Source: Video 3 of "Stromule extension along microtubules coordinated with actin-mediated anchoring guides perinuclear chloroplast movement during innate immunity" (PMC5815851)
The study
The authors use live confocal imaging of leaf epidermal cells of the plant Nicotiana benthamiana to ask how stromules, the thin stroma-filled tubes that emerge from chloroplasts, relate to the cytoskeleton and to other structures in the cell, at rest and during immune responses.

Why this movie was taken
Earlier work had linked the behaviour of stromules to the endoplasmic reticulum (ER), so here stromules, ER and microtubules were labelled in the same cell. Lower leaf epidermis of a transgenic line expressing NRIP1-Cerulean (cyan, chloroplast stroma and stromules), with transient expression of TagRFP-MAP-CKL6 (yellow, microtubules) and SP-Citrine-HDEL (magenta, ER). No drug or immune trigger is mentioned for this movie. One panel, shown in successive parts with different colours: cyan with yellow, then all three merged, then cyan with magenta. The printed clock, apparently h:min:s, reads 00:00:00 in the first frame and 01:00:40 in the last; it is not stated whether the parts repeat the same time series. Frame interval not stated. Scale bar 4.80 µm.

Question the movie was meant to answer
How do stromules change over time, and how are they positioned relative to microtubules and to the ER?

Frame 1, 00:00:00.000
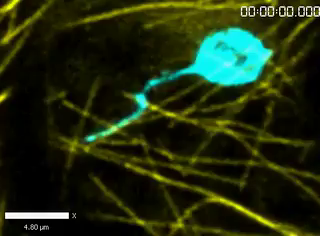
The system is a living leaf epidermal cell in which a chloroplast sends out a stromule, a tubule of stroma bounded by both envelope membranes. NRIP1-Cerulean fills the stroma and so outlines body and tubule. TagRFP-MAP-CKL6 decorates the cortical microtubules, which in plant cells form a dynamic array beneath the plasma membrane. The ER, also labelled, is not displayed in this part. From other work, stromules extend, retract, bend and branch, and actin, microtubules and ER have all been proposed to guide or hold them. The movie can test whether stromule shape and growth follow microtubules, the ER, or both.

At the start the chloroplast, about 5 µm across, already has one long stromule of roughly 10 µm, and its opposite side is drawn into a short point near microtubules. The stromule leaves the body through a tapered base, then bends sharply at a small swelling where a microtubule meets it, suggesting a contact that may hold the tubule there. Beyond the bend it runs straight, overlapping microtubule signal in places, and its tip lies beside a microtubule crossing. The straight stretch suggests tension or a guiding track, but in so thin a cortical layer overlap could be chance, and one frame cannot show whether the tubule is growing, shrinking or anchored.

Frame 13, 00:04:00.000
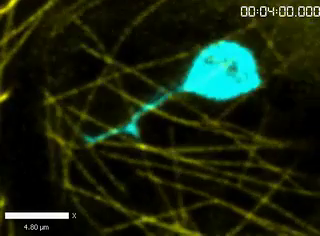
The stromule is being reshaped between changing points of attachment rather than growing: its tip stays within about 1 µm of where it began, while the chloroplast body shifts about 1 µm toward it and the tubule shortens by roughly 1.4 µm. With the tip nearly fixed, the stromule may be pulling the body, but unlabelled actin or cytoplasmic flow could move it too.

The original bend first spreads along its microtubule, then the tubule breaks into several kinks by 2 min. By 4 min it crosses that microtubule almost straight, so that hold was temporary. A triangular bulge has formed further toward the tip and stays put from about 2:40, pointing toward another microtubule, as if pulled sideways by a new contact.

The body becomes teardrop-shaped, and its opposite point slides over 2 µm, staying near microtubules. The microtubule array reorganizes meanwhile, probably by turnover, though a focus shift may contribute. Contacts could therefore be lost and regained as the filaments change.

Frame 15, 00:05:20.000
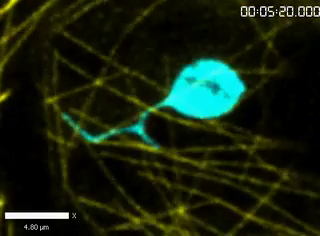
The stromule has switched from shifting its contacts to growing at two ends. Its tip turns at the microtubule crossing where it had stalled and adds about 2 µm in 80 s, along the line of another microtubule. The triangular bulge becomes a true branch: by 4:40 its end reaches the microtubule it pointed toward, and by 5:20 it has moved almost 1 µm along it. This strengthens the idea that the bulge was a sideways pull, and that microtubules can guide extension, through a motor or a growing filament end (neither is visible). The ER could follow the same paths and is not displayed here.

Meanwhile the chloroplast body moves nearly 2 µm toward the branch point, and the tubule between them shortens from roughly 5 to 3 µm. Probably the distal contacts resist while tension draws the body in, with membrane and stroma perhaps redistributed into the growing ends. Actin or streaming could still supply the movement.

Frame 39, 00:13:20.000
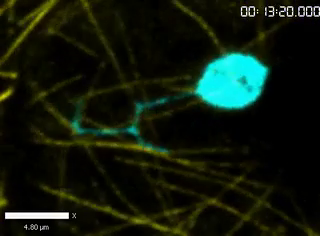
The chloroplast reverses course: from about 7 min its body moves roughly 2 µm away from the branch point, while the branch point shifts only about 0.5 µm. The connecting tubule lengthens from about 3 to over 6 µm and dims, as if stretched thinner (focus may contribute). Stromule length here thus follows body movement against held points. Since pulling by this stromule cannot explain the retreat, another force must act, perhaps actin, streaming or a pull from the opposite pole. That pole sharpens at 8 min and sends out a faint second stromule of about 2 µm by 10:40, gone by 13:20, though the body keeps moving.

The branch grows from about 2 to over 5 µm by 10:00, most of it between 9:20 and 10:00. It first runs beside the strong microtubule, then keeps straight along a thinner one where the two part, and by 13:20 it has withdrawn about 2 µm. The main tip shortens, regrows, then swings to a new angle. Microtubules thus seem to support reversible extension. Yet a kink formed by 6:40 at a microtubule crossing persists at 8-10:40 with no microtubule evident across it, and others pass beside it only later. Something unseen, possibly ER or actin, may hold it.

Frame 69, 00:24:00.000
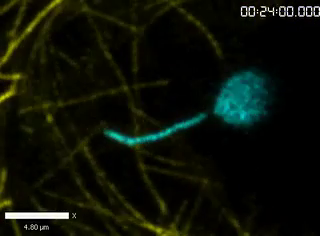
The stromule is now retracting and simplifying: its visible length falls by about half, from roughly 16 to 8 µm, leaving one unbranched tubule. The branch shortens first. By 20:40 its remaining stub is gone, not by withdrawing into the main tubule but because the branch point moves almost 1 µm onto the stub's end. The kink nearer the chloroplast lets go in the same period, so the tubule pulls straight into a V, as a tubule under tension would when one hold fails and another persists.

The two arms differ. The distal arm, whose tip readvances about 2 µm by 18:00, comes to lie along an oblique microtubule, clearest at 18:40-20:40, so a track may keep it straight. The proximal arm has no such partner, which fits tension better. After 20:40 the distal arm loses about 3 µm as the microtubule signal along it weakens, though focus may contribute, while the bend barely moves. The bend stays beside a crossing microtubule even though the strong one near the branch is no longer evident, so a microtubule or the undisplayed ER could hold it.

The shorter tubule brightens, perhaps as stroma fills it. The body blurs and dims, probably by moving out of focus, so the gap at its base need not mean detachment.

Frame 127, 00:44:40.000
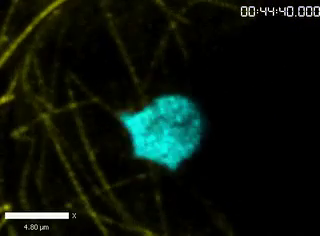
The chloroplast now travels about 6 µm along the line of its stromule, fastest after 30 min, until its body covers the site where the tubule had been held. The net shift of that hold is only about 1 µm through 38:00 while the body closes in and tapers toward it. This fits a tubule under tension steering or pulling the body, though actin or streaming could push from behind. The base is visibly continuous again by 33:20, so the earlier gap was loss of focus, not detachment.

Meanwhile the old tip collapses into the junction by 28:00. A short new arm emerges at a steep angle by 30:40 but is gone by 31:20. A second one starts from a point at 33:20 and reaches about 4 µm at 38:00, its end overlapping microtubule signal. At 38:40 it turns there and runs on to another microtubule, then the whole tubule shortens to about 2.5 µm by 41:20.

By 44:40 no stromule remains, its stroma and membrane probably absorbed into the body. The leading side instead has three points, the uppermost meeting a microtubule, suggesting several separate holds. The lower points lack such a clear partner, leaving room for ER or actin.

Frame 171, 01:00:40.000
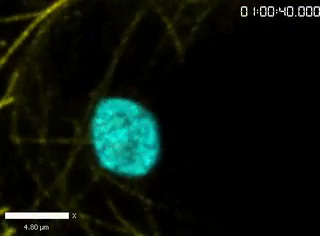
The chloroplast now makes short stromules that come and go within minutes, rather than one long, held tubule. Of its three points, the lower one nearest the former stromule side appears to extend by 47:20 into a stromule of about 2.5 µm that ends at a microtubule crossing, so that point gains a possible partner. At 48:00 it is gone, and a faint tubule of about 2 µm stands instead on the middle of the leading side, either a new stromule or the same one swung round; 40 s later that too is gone. From 48:40 the upper pole draws out along a microtubule to about 2 µm, is lost by 52:00, and extends again by 55:20.

From 56:00 to 58:00 this last tip stays within about 0.7 µm while the body advances about 2 µm and swallows the tubule, which again fits a held tip with the body drawn to it, though actin or streaming could also move it. By 01:00:40 the body is a smooth oval, suggesting that local pulling has relaxed.

At 52:40 the opposite pole is drawn to a point where no microtubules are visible, so something else, perhaps actin or the still undisplayed ER, probably also deforms the envelope.

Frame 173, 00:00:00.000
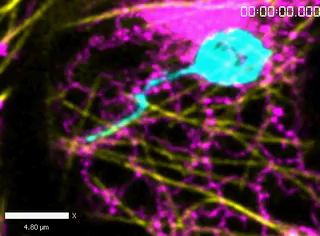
The system has not jumped back to making a long stromule: this part replays the same hour, since the chloroplast has the same bent stromule and pointed opposite side as in the first note. What is new is the ER, whose lumen is filled by SP-Citrine-HDEL. It forms a cortical network of beaded tubules and rings, with a broad, dense mass against the upper side of the chloroplast, probably a sheet or thicker cytoplasm.

The ER accompanies much of the stromule. ER beads flank the tubule near its base and toward the bend, strands run beside the straight distal stretch, and the tip ends at a cluster of ER and microtubules. The opposite point also abuts ER. The microtubule still meets the bend, so neither partner is excluded as a hold.

Earlier work described stromules aligned with ER, branching in patterns like the ER mesh (PMC10726010). Here the ER near the chloroplast and above the stromule is so dense that some proximity is expected by chance, although below it opens into wider meshes, and light microscopy cannot resolve membrane contact. Whether ER and stromule rearrange together is the stronger test.

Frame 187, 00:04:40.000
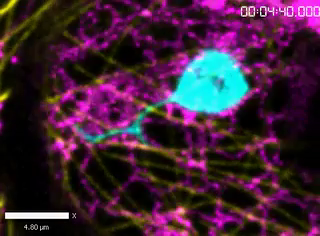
The ER above the stromule rearranges faster than the stromule, so the tubule does not simply copy the whole network. There, rings and strands are replaced between views 40 s apart, while the triangular bulge stays in place from 2:40 to 4:00 before drawing out into the branch. Locally the two still fit together: stromule and ER strands border the same open space beside the branch, the branch ends where ER and a microtubule meet, and the turning tip skirts a denser ER patch. ER could therefore share in the pull credited to microtubules, though the dense network makes chance overlap likely.

The large ER mass slides around the chloroplast to its rear side and withdraws after 3:20, probably carried by actin-myosin streaming. The opposite point slides with the mass's lower edge until 3:20, and an ER strand still reaches it at 4:40, making ER a candidate for that pull. The body then moves about 1 µm toward the branch between 4:00 and 4:40, so flow or loss of a rear hold may add to stromule tension.

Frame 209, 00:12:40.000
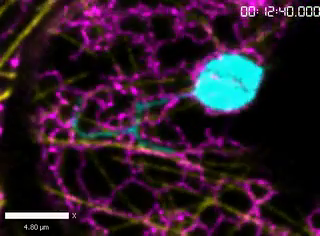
The ER above the stromule opens from dense, sheet-like patches into a polygonal network of tubules between about 6 and 10 min, yet the stromule keeps its main bends, so its shape does not depend on the dense ER remaining. This coarser network makes chance overlap less likely. The stromule now lies in a narrow lane, with ER on both sides along about two-thirds of its length, against under 40% for the same shape placed elsewhere in the network, and with small ER rings beside its distal part and the turned-up tip.

The branch lengthens by 10 min, then withdraws about 2 µm, along a path where ER and microtubule signals coincide, so its guidance cannot be assigned to microtubules alone. ER tubules also lie beside the persistent kink, supporting ER as its hold, though contact is unresolved.

As the chloroplast backs away from about 7 min, ER stays against its rim and a strand runs beside the lengthening base. ER and chloroplast may be coupled or carried by the same flow. The opposite pole's short stromule appears by 8:40 and shrinks to a faint stub by 11:20, with no single ER strand clearly explaining it.

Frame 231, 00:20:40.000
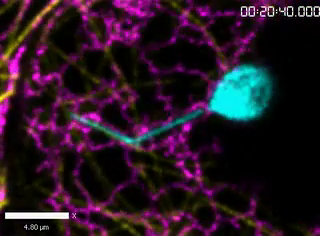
The stromule loses its weaker holds and pulls straight, and part of the ER near them rearranges in the same minutes. The branch collapses from 14:40 to a stub at 16:00, while the strong microtubule and the ER signal along it thin out, so either could have been its support. The small ER rings inside the kink nearer the chloroplast open into larger meshes from about 18:00, as the kink softens and then disappears by 20:40. That timing fits ER as its hold, though microtubules change too.

The chloroplast backs off about 1 µm after 18:00, probably helping to tighten the tubule into a V. The surviving bend sits where ER strands and a microtubule meet, so two-partner anchoring remains possible. The distal arm lies along an oblique microtubule from about 18:40, while the proximal arm has none. ER strands run on both sides of about three-quarters of the tubule, roughly twice the chance level, so it lies in an ER-bordered lane that straightens with it. A track and a lane could thus both shape the V, alongside tension.

ER thins along the body's lower rim but stays around the stromule's base. It lies in the apparent gap there, which further weakens the case for detachment.

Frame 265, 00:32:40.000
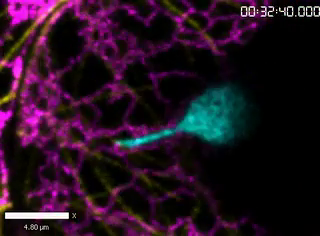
The stromule gives up its distal arm but keeps its hold at the former bend, and the chloroplast then moves toward that hold. The arm halves to about 2.5 µm by 22:40, as the microtubule signal it lay along weakens, and has collapsed into a blunt end at the bend by 28:40, while the bend shifts less than 1 µm. ER strands bracket the remaining tubule on both sides along about 70% of its length, more than twice the chance level, and wrap its end, near a microtubule. The stromule therefore shortens within an ER lane, and two-partner anchoring remains possible.

The body drifts about 1 µm until 28:40, then advances nearly 2 µm in 4 min, tapering into the tubule. A curved ER strand above it barely moves as the body draws away. This weakens the idea that the surrounding ER and chloroplast are carried together, and favours pulling through the tubule, though actin could act on the body alone.

A steep arm about 1.7 µm long, ending beside ER, is seen at 30:40 but is gone by 31:20, so side extensions can fail within a minute.

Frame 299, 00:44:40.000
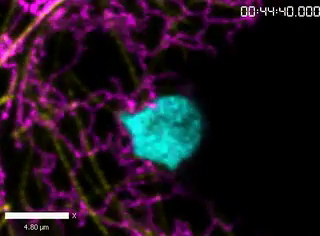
The stromule makes one last exploratory extension, then gives it up while the chloroplast moves onto the old hold. A steep arm of about 2 µm regrows from the bend by 34:40, ending beside ER and near a microtubule. By 38:40 it has turned at about its former end and grown another 2.5 µm to a microtubule, with ER alongside, so both partners remain possible guides. That segment is gone by 40:40, and the tubule by 42:40.

The body moves little until 36:40, then about 3.4 µm by 44:40. At 42:40 its drawn-out corner lies where the bend had been, and a blunt corner remains there at 44:40, so this hold outlasts the tubule. A new upper point has formed about 3 µm away. ER beads and strands border all three points, making ER a candidate where microtubules are not evident, although ER fringes the whole leading side. An ER junction above barely moves as the chloroplast advances, again arguing against bulk flow carrying both.

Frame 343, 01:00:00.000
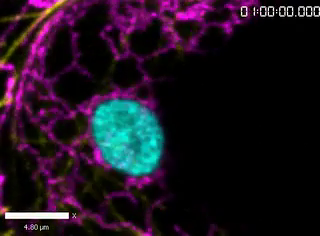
The chloroplast makes brief extensions from changing sites, then rounds up while ER still surrounds much of it, so nearby ER alone does not keep a stromule out. At 47:20 the short lower stromule runs between ER meshes, one a ring pressed against its base, and ends where ER and a microtubule meet. At 48:00 a faint tubule stands on the middle of the leading side instead, reaching into an ER ring there, and is gone 40 s later. By 50:00 a beak at the upper pole is bordered by ER on both flanks, and after withdrawing it reappears shorter at 54:40 within a dense ER patch. Both partners remain possible guides there.

The opposite-pole point at 52:40 has ER along one flank but only faint signal at its tip, so ER is a weak candidate for that pull and actin remains open.

The upper stromule extends until 56:00. Its tip then stays within about 0.7 µm while the body moves about 2 µm up to it by 58:00, and the surrounding ER hardly shifts. By 1:00:00 the body is oval, with ER hugging its upper, rear and lower rim, so local pulling rather than ER proximity probably controls shape.

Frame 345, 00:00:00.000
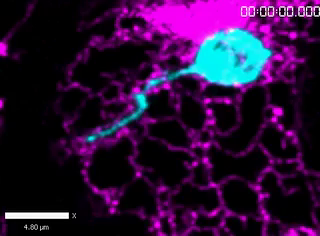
The stromule again lies in its starting shape, because the same hour replays a third time, now with ER and stroma only. Before the restart, at 1:00:40, the chloroplast is still a stromule-free oval fringed by ER.

Without the microtubules displayed, the ER beneath the chloroplast stands out as an open network of beaded tubules around meshes about 2-4 µm wide, while the ER near and above the body is much denser. Where the network is open, a close fit between stromule and ER is less likely to be chance.

The stromule follows this network only in part. Its distal stretch runs along the upper border of a large mesh and its tip ends at an ER cluster, while its base spans an open gap. ER beads and strands flank the bend, whose outer side faces a mesh. This pattern fits ER holding the tubule at intervals, with tension between, but the microtubule at the bend remains an equal candidate and contact is unresolved.

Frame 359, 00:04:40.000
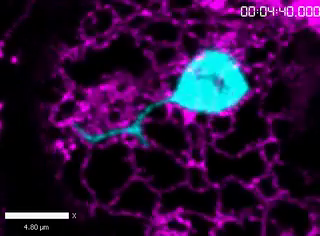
The chloroplast reshapes its stromule against an ER that is stable on one side and restless on the other. Above the stromule, ER rings and strands are replaced within 40 s, whereas the open network below keeps most of its larger polygons through 4:40. The stromule stays along the border between these regions, with ER on both sides of about two-thirds of it, well above chance.

The triangular bulge forms by 2:40 where lasting polygon edges meet. By 4:40 its branch follows the margin of one mesh and ends near an ER strand. This strengthens ER as a possible anchor or guide, though the microtubule there is simply not displayed. The turning tip skirts a dense ER patch that builds up beside it after 2:40.

Between 4:00 and 4:40 the body moves about 1 µm toward the branch while the polygons below hardly shift, so the whole cortical ER is not carrying it. The rear mass has largely withdrawn by then, so local streaming remains possible. ER near the rear point is now faint and beaded, making a tether there less certain.

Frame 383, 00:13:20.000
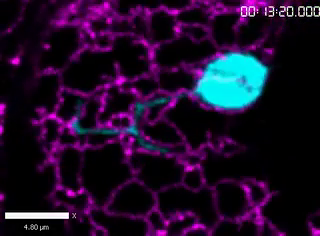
The stromule's shape now depends on a few points of hold while both the ER and the chloroplast move, as the dense ER above it opens into tubules. From 6 to 13:20 the body backs off about 2 µm, yet the kink near its base stays within about 0.5 µm from 7:20, with ER around it. The larger polygons below shift by less than 0.5 µm, so the cortical ER as a whole is not carrying the body; actin or local flow remains possible.

The straight distal part has lifted about 1 µm off the mesh border it once followed, but ER strands still flank most of the tubule on both sides, so it moves within a lane rather than leaving the ER. It now runs from the branch point to a sharp corner beside an ER junction, which fits tension between holds.

The branch more than doubles to about 5 µm by 10:00, growing fastest after 9:20, then loses roughly 2 µm although ER remains along its vacated path. ER loss therefore probably did not cause withdrawal.

An ER strand touches the rear point at 7:20, before its stromule extends, but little ER borders that tubule at 10:40, and a faint stub without a clear ER partner lasts to about 12:40.

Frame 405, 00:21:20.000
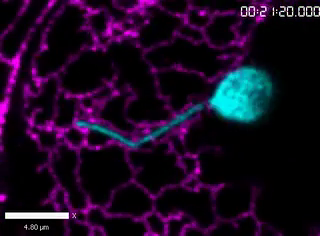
The stromule gives up its weaker holds and tightens into a V against one surviving point. The branch regrows slightly until 14:40, then collapses to a swollen stub by 16:00. The swelling is probably stroma flowing back. ER still lies near the vacated path, which again argues against ER loss as the cause.

From 18:40 the stub's end stays nearly fixed while the branch point approaches it, backs off briefly by 19:20, and reaches it by 21:20. That end sits at the border of the open ER polygons below, whose larger junctions barely move. This strengthens a stable ER junction as the hold, although the microtubule there is not displayed.

ER flanks the base on both sides at 17:20-18:40, but the kink still straightens, so a channel of ER does not fix the tubule's shape. As the V forms, ER strands line both sides of about three-quarters of the tubule, so lane and tubule straighten together, and which leads cannot be told. The upturned distal corner lets go by 16:00, and the tip advances about 1 µm by 17:20, then retreats. The body backs away about 1 µm, mostly after 17:20, and tapers toward the tubule, consistent with tension.

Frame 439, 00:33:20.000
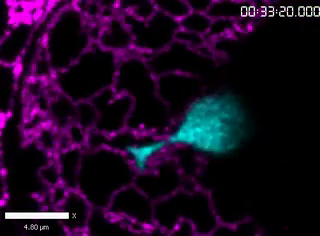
The stromule shortens from both ends of its remaining tubule, suggesting tension against a hold that yields. Its distal arm shrinks from about 4.6 to 2 µm by 24:40, pauses until 27:20, then collapses into a blunt end. By 30:40 a steep arm of about 1.7 µm emerges, its end fringed by ER, and is gone by 31:20. By 33:20 two short points remain, the lower beside a polygon edge.

The body drifts about 1 µm until 29:20, then advances over 2 µm. After 30:40 the junction itself slides more than 1 µm toward the body, which pushing from behind would not readily explain.

Larger ER junctions below barely move, so the stromule slips relative to them, though they could still serve as successive contacts. Two ER strands run parallel to the tubule, one on each side of most of its length, and keep bracketing it as it swings. This close co-alignment, more than twice the chance level, suggests that ER and tubule are coupled or share a track. The base is visibly continuous by 33:20, with ER beside its narrowest part.

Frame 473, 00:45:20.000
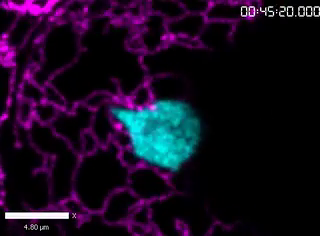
The chloroplast trades its last long stromule for short points while moving about 4 µm toward the old hold. The lower point lengthens into a steep arm of about 3 µm by 37:20, bordered by ER on parts of both sides. By 39:20 the tubule has swung up and extended nearly straight, leaving the turn I placed near 38:40. Its sideways shift of over 1 µm means that turn was only briefly held.

The tubule still crosses the former bend site as it shortens to about 2.5 µm by 41:20, and the body's corner stops there at 43:20. That site lies beside a large ER polygon that lasts throughout, supporting a stable ER contact, although the microtubule is not displayed.

ER flanks the narrow base at each stage, yet the tubule withdraws, so this proximity does not keep it out. By 45:20 the upper point reaches about 2 µm into space the body had not occupied, between bright ER strands. It was therefore drawn or pushed outward, not left behind by the moving body.

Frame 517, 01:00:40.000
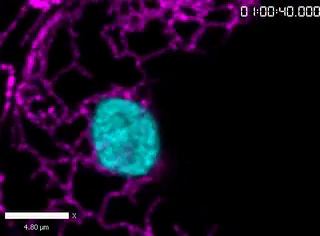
The chloroplast probes from changing sites, yet returns to one site that its body finally reaches, then rounds up. The upper point of 45:20 gives way to a lower stromule of about 2.5 µm at 47:20. At 48:00 that is replaced by a faint tubule of about 2 µm from the middle of the leading side, running between ER strands and gone by 48:40. The upper pole then extends twice, at 48:40-51:20 and 54:40-57:20, fully withdrawing in between. The tips at 50:40 and 55:20 end within about 0.5 µm of each other beside an ER strand, suggesting a lasting attachment or guide there, although the microtubule noted earlier is not displayed.

The second tip runs on almost 1 µm by 56:00 and then stays nearly fixed while the body moves about 2 µm up to it by 58:00. At 58:40 the body's corner sits at the shared site, while the ER above and beside it shifts only about 0.2 µm. This favours local pulling over the whole ER carrying it; actin could still contribute.

The rear point at 53:20 has little ER at its tip. By 1:00:40 the oval body is still ER-fringed. Over the hour, ER lanes accompany the tubules and may supply local holds, shared with microtubules, but proximity alone neither sustains nor fully explains stromules.

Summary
The chloroplast shapes its stromules through a few changeable holds, along microtubules and within lanes bordered by ER. The same hour is shown three times, so this is one chloroplast. At 0:00 its stromule is about 10 µm long and bent where a microtubule meets it. By 2:40 a sideways bulge forms, and by 5:20 it is a branch moving along a microtubule. From 7 to 13 min the body backs off and the tubule stretches, while the branch point stays nearly fixed and the branch peaks above 5 µm at 10:00. The branch collapses between 14:40 and 16:00, and by about 21 min the stromule is a V around one surviving hold, its distal arm lying along a microtubule. That arm is lost by 28 min. From about 29 to 44:40 the body moves toward the hold and covers it, leaving short points. Until 58 min it makes brief stromules from changing sites, and by 1:00:40 it is a smooth oval. Meanwhile the microtubule array and dense ER rearrange, while larger ER polygons below the stromule persist longer.

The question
The movie answers the first half clearly and the second partly. Stromules extend, kink, branch, shorten and vanish within minutes. Microtubules are the best candidate for guiding growth: the tip and branch follow them at 4:40-5:20, the branch again by 10:00, and the distal arm at 18:40-20:40. Until about 21 min, microtubule signal lies on roughly 55-75% of the tubule, against about 35-40% for the same shape placed at random. ER relates differently: it lies beside the tubule, not on it, with strands on both sides of about 65-80% of its length until 33 min, against 30-45% by chance. Stromules thus sit in ER lanes that straighten and swing with them. Yet the branch withdraws after 10:00 while ER remains on its path, and at 1:00:40 ER surrounds a chloroplast without stromules. Whether ER leads or follows cannot be told, and holds cannot be assigned to one partner. Actin is unlabelled, membrane contact is unresolved, and nothing was perturbed.

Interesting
1. The chloroplast body reaches sites its stromule held earlier (29-44:40). At 56:00-58:00 a tip stays within 0.7 µm while the body moves 2 µm up to it and nearby ER hardly shifts. Stromules may steer chloroplast movement. I am fairly confident of the association but less of pulling, since actin could act on the body. Cutting the tubule with a laser while imaging actin would test this.

2. The branch point moves onto the nearly fixed end of the branch stub (18:40-21:20), and the arms straighten. The proximal arm lies on no microtubule, which suggests tension; the distal arm lies along one, so a track may straighten it. I am moderately confident of tension, less so of the anchor. Recoil after cutting one arm, or after depolymerizing microtubules, would test it.

3. The rear pole is drawn to a point at 52:40-53:20 with no visible microtubule and little ER at its tip. A third system, perhaps actin, may deform the envelope, or a partner may lie out of focus. My confidence is low. Three-dimensional imaging with an actin marker, with and without latrunculin, would distinguish these.

